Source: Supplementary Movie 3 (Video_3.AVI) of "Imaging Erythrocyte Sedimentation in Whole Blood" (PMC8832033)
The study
The authors compare three optical methods (blue-light transmission, two-photon and light-sheet microscopy) for viewing how human red blood cells are arranged while blood stands still and sediments. Blood comes from healthy donors, with hematocrit set to 45%.

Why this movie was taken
It is the two-photon recording. Red cells are resuspended in their own plasma, which is dyed with fluorescein (300 µM). Brightness reports plasma; the unstained red cells appear dark. The sample is in a 3 mm × 3 mm square cuvette viewed from the side, with a 5×/0.25 NA objective focused near the side wall (resolution about 2 µm lateral, 20 µm axial); single cells are not resolved in the bulk. One frame every 10 s; the printed clock runs from 00:00 to 00:33 h:min. Picture width about 1.5 mm. Illumination is uneven (Gaussian profile). The experimenter periodically shifts the sample to keep the top surface of the cell suspension in view. The image is tilted within a black surround.

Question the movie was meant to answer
How are red cells and plasma arranged in standing blood, and does this arrangement change over time?

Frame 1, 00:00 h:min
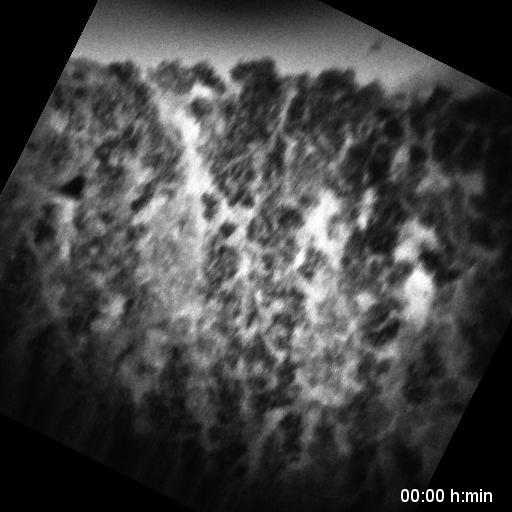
Standing blood here has already separated into linked red-cell aggregates and plasma-filled gaps, rather than an even suspension of single cells. Red cells exclude the fluorescein and appear dark, while the dyed plasma marks the space between them. The clumps are tens of micrometres to over 100 µm across, far larger than an 8 µm cell, so each must hold many cells. The fine striations in some may be rouleaux, though single cells are not resolved.

In other work, fibrinogen and other large plasma proteins make red cells stack face to face into rouleaux, which branch and join. At 45% hematocrit these can form a space-spanning, gel-like network. The cells are denser than plasma, so the network compacts under its own weight and plasma must escape upward.

Cell-free plasma already lies above a lumpy cell front, so some settling has probably occurred. Below it, a plasma-rich cleft, roughly 50–100 µm wide, runs obliquely from near the front into the suspension, and smaller pockets surround isolated clumps. The cleft could be a drainage path, but one frame cannot show flow. The dim lower region partly reflects uneven illumination, not necessarily denser packing. The movie will test whether this architecture persists, coarsens or reorganises as the cells sink.

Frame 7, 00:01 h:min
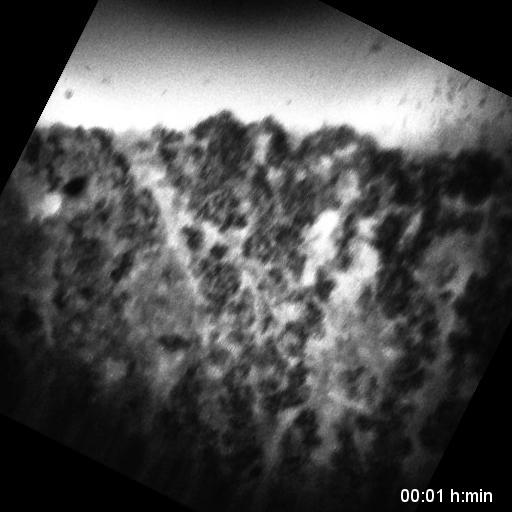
The red-cell network is collapsing and expelling plasma, but unevenly across its width. The front sinks steadily by roughly 150–200 µm. In the centre, clumps about half a millimetre down descend less than half as far and deeper strands barely move. On both flanks, clumps down to several hundred micrometres sink about as far as the front. A simple sample shift would carry everything together, so these differences point to real collapse. The central column is probably squeezed by its own weight against contacts that still hold below, while the flanks lack that support. Plasma drains upward into the growing clear layer.

The drainage architecture changes as well. The oblique cleft persists but narrows and shortens, a large plasma pocket on the right stretches and closes, and pockets nearer the centre become larger or better defined. Plasma is probably being rerouted as clumps shift, though flow itself is not visible.

One dark clump on the left stays put while its neighbours sink past, with a plasma pocket beneath it, so it is probably stuck to the wall. Small dark specks in the cleared plasma may be cells or small aggregates left behind.

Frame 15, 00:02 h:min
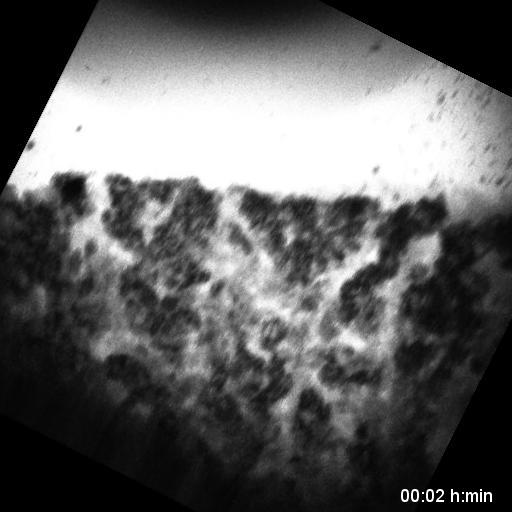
The centre of the network keeps compacting against a supporting layer below, while its left flank slides down past it. The front sinks at a steady pace by roughly another 200 µm, while a ring-shaped clump deeper in the centre hardly moves, so the layer between them loses about a third of its height. To the left, strands a few hundred micrometres down sink about twice as far as the front, so the network shears as well as compacts. Lumps on the front level out.

Plasma gaps reorganise into longer channels. The left cleft's upper part widens as the flank drops away, before breaking up, the right-hand pockets narrow, and two slanting channels come to flank a wedge of dense red cells. The central one reaches the clear plasma. Between the right-hand pockets, a thin strand thickens into a dark cord, probably through aggregates packing together. Weakly bonded contacts probably yield under the weight, letting escaping plasma enlarge easier routes; out-of-plane motion could contribute.

The dark left clump stays put until the front reaches it, supporting wall adhesion. Nearby, a rounded cell mass briefly projects above the front, possibly lifted by outflowing plasma.

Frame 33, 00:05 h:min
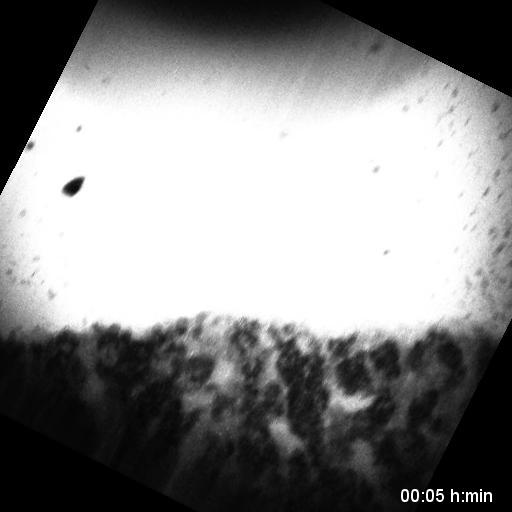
The support beneath the central network gives way, and its plasma gaps open into wide channels and then partly close again. The front sinks roughly 400 µm in about three minutes, passing the level where the ring-shaped clump had seemed almost stationary. From about 00:03, clumps a few hundred micrometres beneath the central front sink about one and a half to two times as fast as the front itself. The network is therefore being stretched and torn below its top, not simply pressed from above.

Plasma pockets enlarge under the front, and near-vertical channels open into the clear plasma, breaking the central and right-hand network into separate clumps. Weak aggregate contacts probably part as the cells below drop away, and escaping plasma widens the gaps, though flow is not resolved. The clumps then sink and pack together under the front, although weak illumination may exaggerate their density. Rounded masses, a dense central column and a few isolated pockets remain. The left shoulder lags, then drops quickly, so support also fails unevenly along the front.

The dark left clump now hangs alone in cleared plasma at an unchanged position, strongly supporting wall adhesion and arguing against a sample shift. Several specks also stay fixed and are probably attached; others at the right change position. There, two larger clumps, one about 170 µm long, each appear in the clear plasma for a single frame, probably loose aggregates passing quickly.

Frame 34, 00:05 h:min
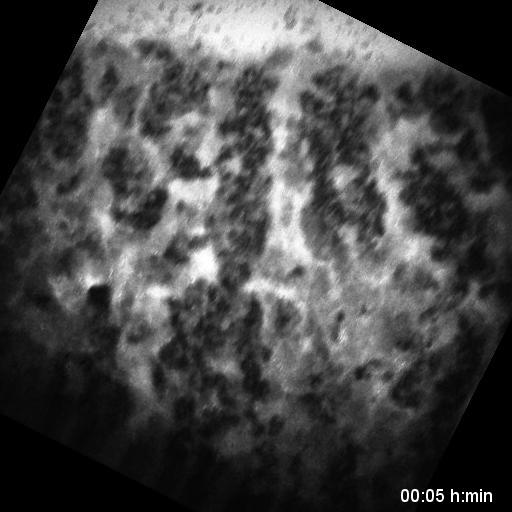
The cell front has not risen. Front and suspension now sit about 800 µm higher in view within the same clock minute, and the wall-stuck clump has left the field, so the experimenter has shifted the sample. No settling rate can be read across this step.

The new view shows that the deeper network is still open. Red-cell aggregates form clumps and columns separated by connected plasma gaps. A near-vertical channel, roughly 50–100 µm wide, runs about 600 µm down from the clear plasma and widens at its base, where finer gaps branch off. Another winds between clumps on the right, while the left has irregular pockets. This layout suits drainage, with small gaps probably feeding trunks to the surface, though flow is not visible.

The packing seen just before the shift was therefore limited to the layer then in view, and the dark bottom now should not be read as dense without better light.

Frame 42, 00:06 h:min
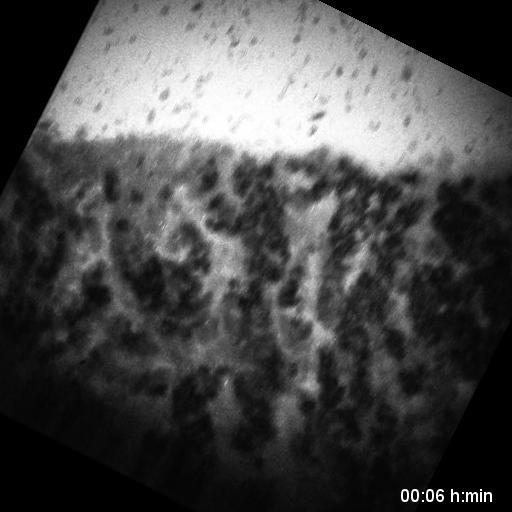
The deeper red-cell network now falls faster than its own top, and the main drainage channel loses its open exit. The front sinks about 300 µm, faster on average than in the previous three-minute stretch. During the first half minute or so, central and right-hand clumps some 750–900 µm below it sink about twice as fast, at roughly 400 µm per minute, while material deep on the left lags. The upper network is therefore being stretched lengthwise, which reverses the earlier compaction of the centre. Support has probably failed below, and the cells above follow as their contacts part.

The columns flanking the central channel descend with it. The channel splits into pockets and branches, then a bridge of aggregates closes across it beneath the front, leaving a wedge of plasma below. Outflow there probably shifts to narrower gaps or out of the imaged plane.

Under the left front, distinct clumps and gaps give way to a hazy layer, perhaps cells and plasma mixed within the optical section; the overall dimming is not evidence of plasma loss.

A second dark clump, deeper on the left, stays put as the network sinks around it, probably held by the wall, so the fast deep motion is not a sample drift. Many specks appear in newly cleared plasma; one emerges from the front and remains fixed, supporting adhesion there too.

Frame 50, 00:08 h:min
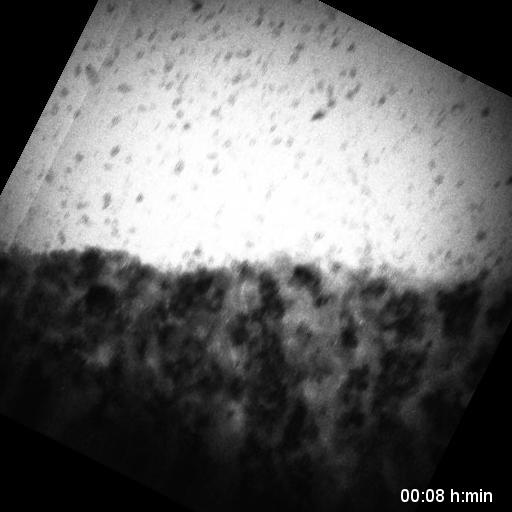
The collapsing network reaches its fastest descent so far, reopening its plasma exits and then closing over them. The front sinks roughly 330 µm and speeds up, from about 200–260 to nearly 290 µm per minute, while attached specks above it and the deeper left clump hold position, so the descent is real.

The bridge sealing the central channel gives way and the channel again meets the clear plasma, making the closure in my last note temporary. To its left, a narrow channel swells into a rounded pocket, and a slanting gap above it reaches the front. Both routes then break into hazy, mottled gaps among sinking clumps. Plasma probably builds up under weak aggregate contacts, forces them apart and escapes, after which the unsupported walls slump inward. Out-of-plane motion could mimic some of this.

Small cell masses appear at or just above the openings, perhaps lifted by outflow or simply lagging. The hazy layer under the left front is gone, replaced by compact clumps. Sinking keeps accelerating even as individual exits change, which suggests that drainage is shared among many routes. The top now also catches up with the network below, which moves at a similar pace.

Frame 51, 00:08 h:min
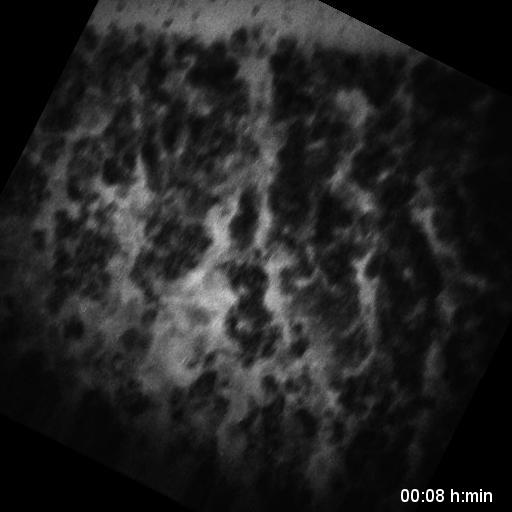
The sinking network has not rebounded: the front sits roughly 690 µm higher in view within the same clock minute and the earlier specks are displaced, so the experimenter has shifted the sample again. Settling cannot be measured across this step, and the dimmer clear plasma probably reflects uneven illumination or altered imaging settings rather than dye loss.

Below the compacted top, the red-cell network is still open and coarsely branched. A near-vertical channel runs down from the front, where small clumps partly obstruct its mouth, splits around an elongated aggregate and joins a plasma pool a few hundred micrometres across. Finer gaps thread between small clumps around and beneath the pool. To the right, winding channels narrow or end below the front, at least in this plane. Plasma squeezed from below probably collects in the pool and escapes through the trunk, although flow is not visible.

The closure described in my last note was therefore local to shallow layers: deeper drainage space persists.

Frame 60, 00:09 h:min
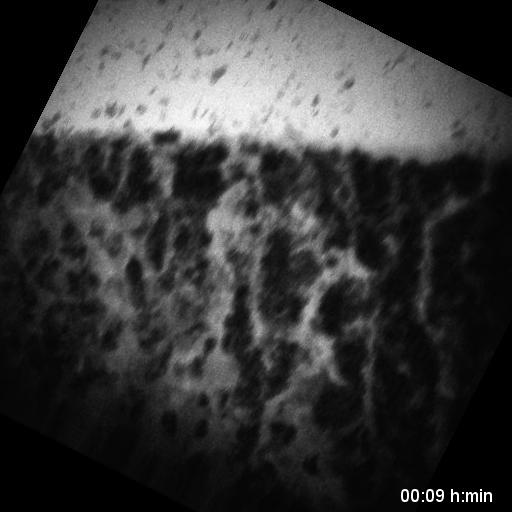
The upper red-cell network now sinks largely as a block, while plasma collects and reroutes beneath it. The front descends about 300 µm in roughly 90 s, and the elongated aggregate flanked by the split channel sinks almost as far, so the layer between them keeps most of its thickness. Space is lost deeper down: the large plasma pool shrinks and breaks up among descending clumps. The network there is probably yielding and passing plasma upward.

The central trunk stays open at first, is partly blocked at its mouth, reopens, then narrows again as small clumps crowd it. Below this constriction plasma gathers in a rounded pocket, a second short channel widens to its left, and a branching channel opens on the right. This fits plasma backing up and forcing neighbouring contacts apart, though out-of-plane movement could contribute.

A small cell mass stays just above the front and sinks with it. Many specks in the clear plasma shift position, so some are probably suspended cells or aggregates rather than wall-attached.

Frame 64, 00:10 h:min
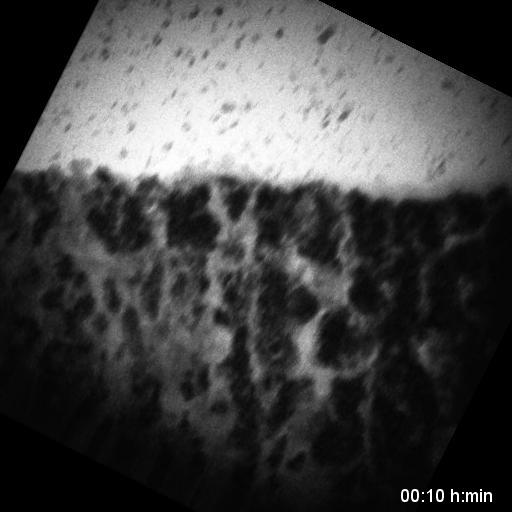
Plasma is being forced upward through the sinking red-cell network, and small cell clumps now act as tracers of that counterflow. The front descends roughly 110 µm in about 40 s, about three-quarters of its previous pace. A clump beside the elongated aggregate instead rises roughly 80 µm along the trunk, then stalls above the aggregate's tip. Another holds its height as the front sinks toward it, lodging near the mouth and splitting the trunk into two arms. Movement through the optical section could mimic some of this, but it is the best evidence yet for upward flow.

A faint cell haze appears above the front near the mouth, then spreads and thins, probably cells ejected by the outflow.

On the right, a long channel closes along much of its length, leaving a pocket at its base. Nearer the centre, a pocket widens and a passage above it opens toward the front, so drainage has probably rerouted. Many specks sink too, so they are not wall markers.

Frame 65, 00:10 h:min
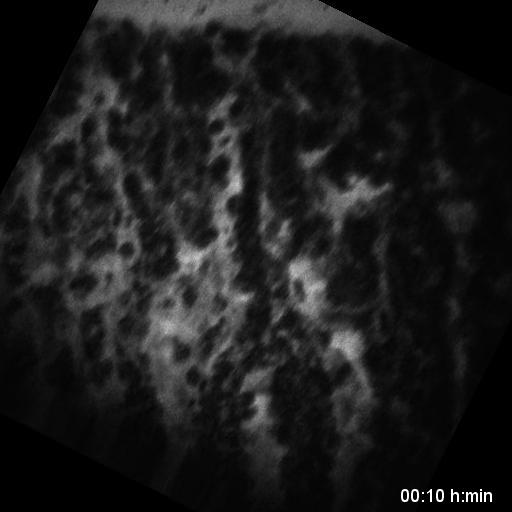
The red-cell network has been moved into a new view, not lifted by rebound: within the same clock minute the front and recognisable structures below it, including the forked trunk and the elongated aggregate, appear roughly 450–500 µm higher together. This sample shift hides any real settling. The clear plasma's lower brightness is probably uneven illumination, not dye loss.

The deeper suspension remains strongly segregated after ten minutes. Under a compact cap about 200–250 µm thick, which was already dense when better lit, small rounded aggregates sit in a connected plasma mesh, especially left of the elongated aggregate. Plasma pools there feed the trunk, whose lumen is strung with clumps; on the right, pockets are larger and more isolated. Several plasma-rich tracts also extend steeply downward, so drainage space reaches well below the earlier view.

The cap probably throttles outflow, letting plasma collect beneath it and loosen neighbouring aggregates. One plane cannot show whether the pockets connect out of view, or which carry flow.

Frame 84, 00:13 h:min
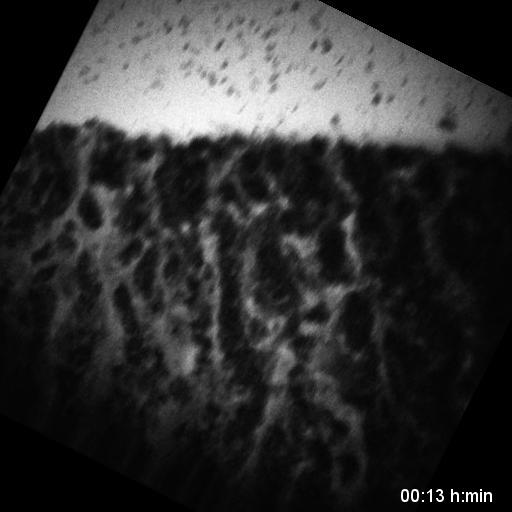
The red-cell network is still collapsing, but more slowly. The front sinks roughly 300–330 µm in a little over three minutes, about half the pace of the two previous settling stretches, and slows slightly toward the end. The elongated aggregate descends nearly as far, so the cap above it thins only modestly while wide plasma spaces beneath shrink.

The broad trunk narrows to a thin seam along the aggregate, and the plasma-rich area to its left closes down to a small pool among packed clumps. Drainage space becomes finer: a branching mesh on the left converges on a narrow route toward the front, and a slender channel opens on the right. Narrower gaps resist flow more, which probably explains the slowing.

Better illuminated, the cap consists of dense clumps separated by thin plasma passages, so my earlier throttling cap is better seen as a leaky, not continuous, barrier. Specks increase as plasma clears; many shift, but a large one at the right emerges from the front and stays put, probably wall-attached.

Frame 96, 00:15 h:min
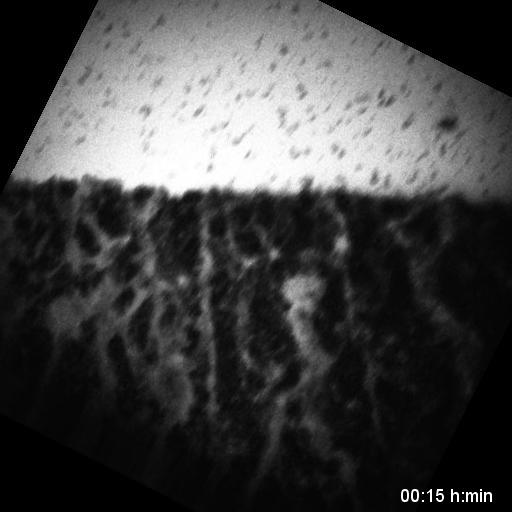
The red-cell network slips, then gathers plasma into wider channels beneath the front. The front descends about 160 µm in two minutes, but not evenly. Around 00:14 the whole visible layer drops about 27 µm within one ten-second interval, more than twice the 12 µm before it, then continues at only 9–10 µm. The large wall-stuck clump stays fixed and specks in the clear plasma keep falling at their usual pace, so neither a sample shift nor missing time explains the jump. The network probably lost a hold on the wall, or support gave way below. Most deeper clumps sink nearly as far, so this layer compacts little; more of the compaction may lie below view.

Beside the elongated aggregate, within about half a minute of the slip, small clumps disappear from between the plasma pockets, which fuse into one broad channel. Its top swells to about 120 µm across but ends below the dense cap, suggesting plasma collects where its exit is restricted. The narrow trunk straightens and becomes continuous almost to the front. Before this, a dark obstruction in it appears to rise roughly 100 µm against the sinking network, probably a clump carried by upward plasma, though out-of-plane motion could mimic this.

A left pool enlarges and a right channel opens further as its neighbour narrows. My explanation of slowing by ever-finer gaps was therefore too simple: channels still coarsen locally while settling slows.

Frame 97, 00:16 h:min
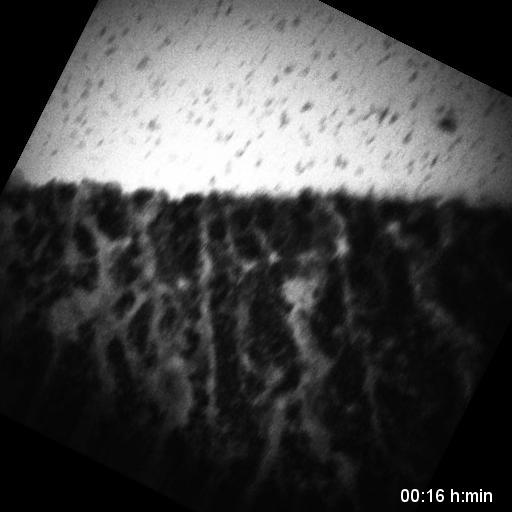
The compacted red-cell network is now settling more slowly than the loose cells above it. The front sinks only about 10–15 µm, and channels and clumps beneath it move almost as far, so this layer descends with little change in thickness. Groups of specks in the clear plasma keep their arrangement while falling roughly 30–40 µm, about three times as far, whereas the wall-stuck clump stays fixed, ruling out a sample shift. These specks are probably small aggregates sinking through open plasma, while the network must force plasma out through narrow passages. They are catching up with the front, so "left behind" no longer fits most of them; outflow may have ejected some earlier.

Plasma above the swollen channel head becomes more distinct near the cap's base, while the head's right side shrinks. It may be seeping upward through aggregate contacts, though out-of-plane motion could look similar. The main trunk is otherwise almost unchanged, so channels outlast this small descent.

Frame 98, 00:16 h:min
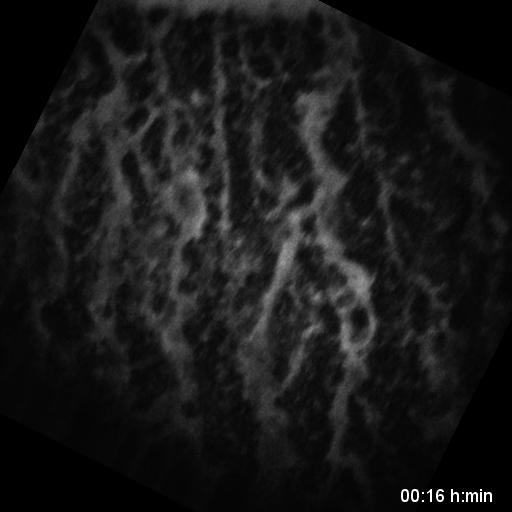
The red-cell network has kept its architecture, and the experimenter has moved the sample: the front, trunk, left pool and swollen channel all sit about 540 µm higher in view with their spacing preserved. No settling rate can be read across this step, and the dimmer plasma probably reflects uneven illumination.

The deeper suspension still holds much plasma at 16 minutes, in long, steep tracts reaching about 1 mm or more below the front. The broad channel proves to be the stem of a branching system. Two limbs join at its base; the right one splits around an aggregate some 50–80 µm across, rejoins and continues down. The left pool also connects to a descending tract. Plasma squeezed from below probably converges into these stems and backs up beneath the dense cap, although flow is not visible.

The narrow trunk I called "main" fades into a mottled region about 600 µm down, so the broad channel looks like the larger deep collector, at least in this plane.

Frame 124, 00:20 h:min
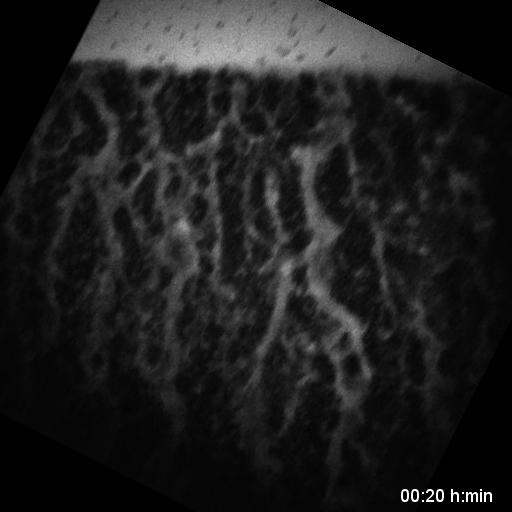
The red-cell network keeps settling at roughly half its 13–15 minute pace while plasma opens new routes through it. The front sinks about 160–170 µm in some four minutes. The branching stem and the aggregate ringed by its right limb descend about 85–90% as far, even though they lie up to nearly 1 mm down. This supports the idea that most compaction happens deeper still.

Beside the stem's fork, a stubby plasma limb grows into a finger between two aggregates. Its tip stays level or rises slightly as the cells around it sink, so relative to the network it advances roughly 150 µm. It swells, then thins, as if plasma pushed the contacts apart and partly drained, though out-of-plane motion could contribute.

Nearer the front, a small left pocket extends into a slanting passage that joins the narrow trunk. The trunk's straight top fades as a route bending right becomes clearer, nearly reaching the front. The broad stem and left pools narrow, consistent with slow drainage, yet their branching plan persists.

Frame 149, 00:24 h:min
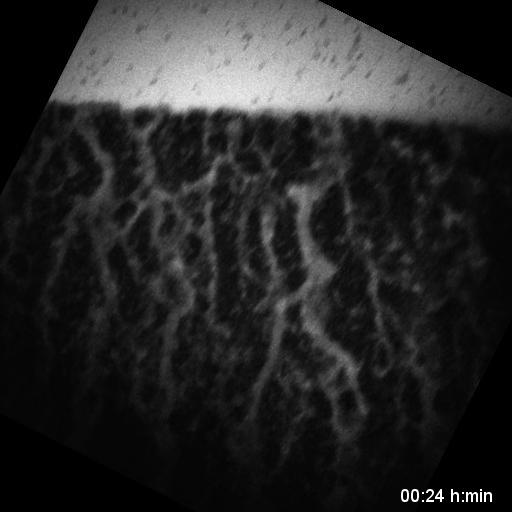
The upper red-cell network now sinks almost as a rigid block, so the squeezing that drives its descent is probably happening below view. The front descends gradually by roughly 115–120 µm in about four minutes, around 70% of its previous pace. The swollen head of the broad stem, its fork and the ringed aggregate, up to about 850 µm below the front, move essentially as far. The gradual descent argues against a sample shift.

Because this layer keeps its thickness, plasma expelled from deeper levels must cross it to reach the clear zone. Its channels therefore probably act as standing conduits. The stem, narrow trunk and finger keep their shape and spacing, and the stem is no longer clearly narrowing. Changes are small: the link between the stem and left limb becomes more distinct, while some left pools fade slightly.

Fading of the lowest tracts may reflect weak illumination, so it does not prove closure.

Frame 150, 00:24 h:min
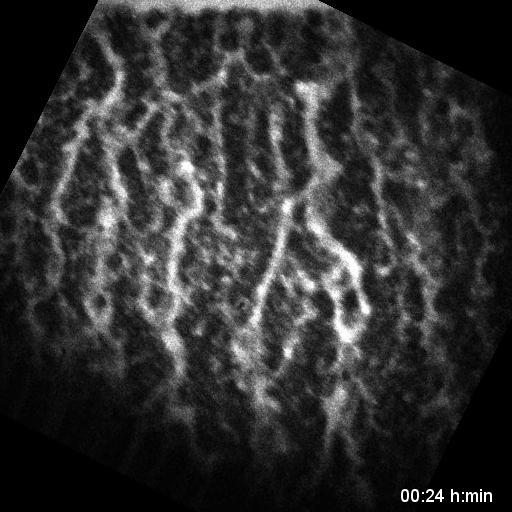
The red-cell network keeps its architecture while the experimenter moves the sample: within the same clock minute the front, the stem's swollen head, its fork and the ringed aggregate appear roughly 270–300 µm higher, with nearly unchanged spacing. Settling cannot be measured across this step, and the brighter deep plasma reflects illumination or imaging settings, so the earlier fading was not closure.

At 24 minutes, drainage space still reaches more than 1.1 mm below the front. Below the ringed aggregate, the stem's right limb reaches another junction and divides into fainter descending tracts, while its left limb opens into a mottled plasma mesh. Two tracts farther left also run deep and split around small aggregates. Plasma from these fine gaps probably converges upward into wider conduits, although flow is not visible.

The broad stem is therefore one of several deep collectors, not clearly the dominant one as I suggested at 16 minutes. Several conduits become finer near the front, so the cap probably still restricts outflow.

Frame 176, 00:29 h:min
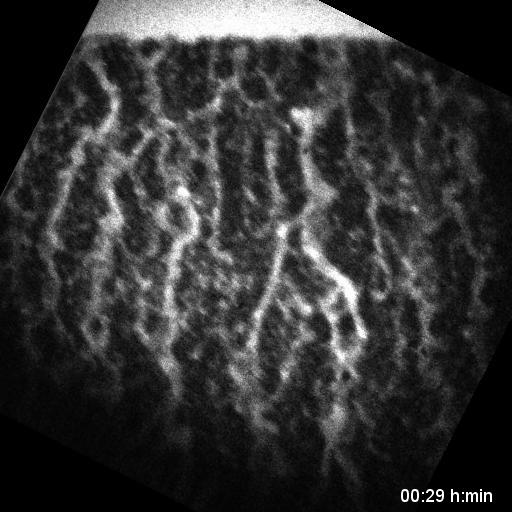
The red-cell network keeps settling more slowly, and plasma now passes through part of its otherwise stable channel system as a pulse. The front sinks gradually by about 80 µm in some four and a half minutes, roughly two-thirds of its earlier pace. The stem's head, fork, ringed aggregate and junction below it descend nearly as far, so most squeezing probably still happens deeper than about 1 mm.

In a left-hand tract, a plasma pocket swells to roughly 90 µm across. Its bulge extends upward by about 40 µm while the surrounding cells sink, then it narrows within about a minute as the channel above becomes more distinct. Plasma probably built up behind a narrow or clogged passage, pushed the aggregates apart and escaped upward, letting the walls settle back; out-of-plane motion could look similar.

My "standing conduits" therefore keep their plan but can drain intermittently. The broad stem thins modestly, consistent with slow emptying or reduced supply.

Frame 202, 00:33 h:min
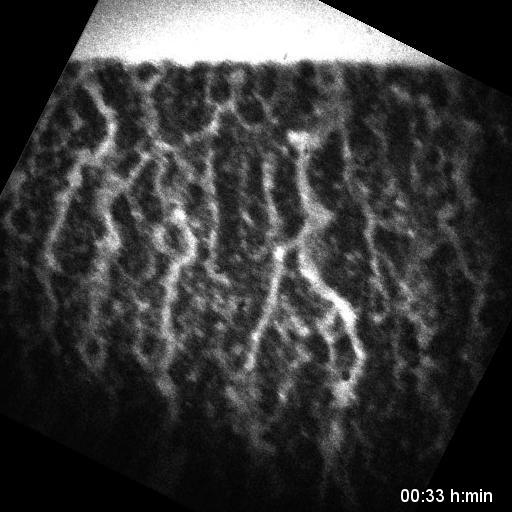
The red-cell network is still sinking almost as a block, but its slowing has nearly levelled off. The front descends steadily by about 70 µm in some four minutes, close to the previous pace. The stem's head and fork, and the tips of tracts about 900 µm down, move about 90–95% as far, so most squeezing probably still occurs deeper.

Plasma reroutes at the base of the ringed aggregate as the network slides past a fixed obstacle. A small dark clump that sat beneath the junction has not moved at all, so it is probably stuck to the wall, and the sinking network has carried the loop's lower end down onto it. As the junction passes, a plasma pocket brightens below the clump, the channel on the aggregate's right side, which previously ended short of the junction, becomes continuous with it, and the left side thins. The obstacle probably parts the aggregates or diverts plasma to the right, though out-of-plane motion could look similar. This also shows that the network slips along the wall.

Elsewhere the branching plan persists. Over half an hour, loose clumps and short-lived gaps have given way to slowly settling aggregates crossed by long-lasting channels.

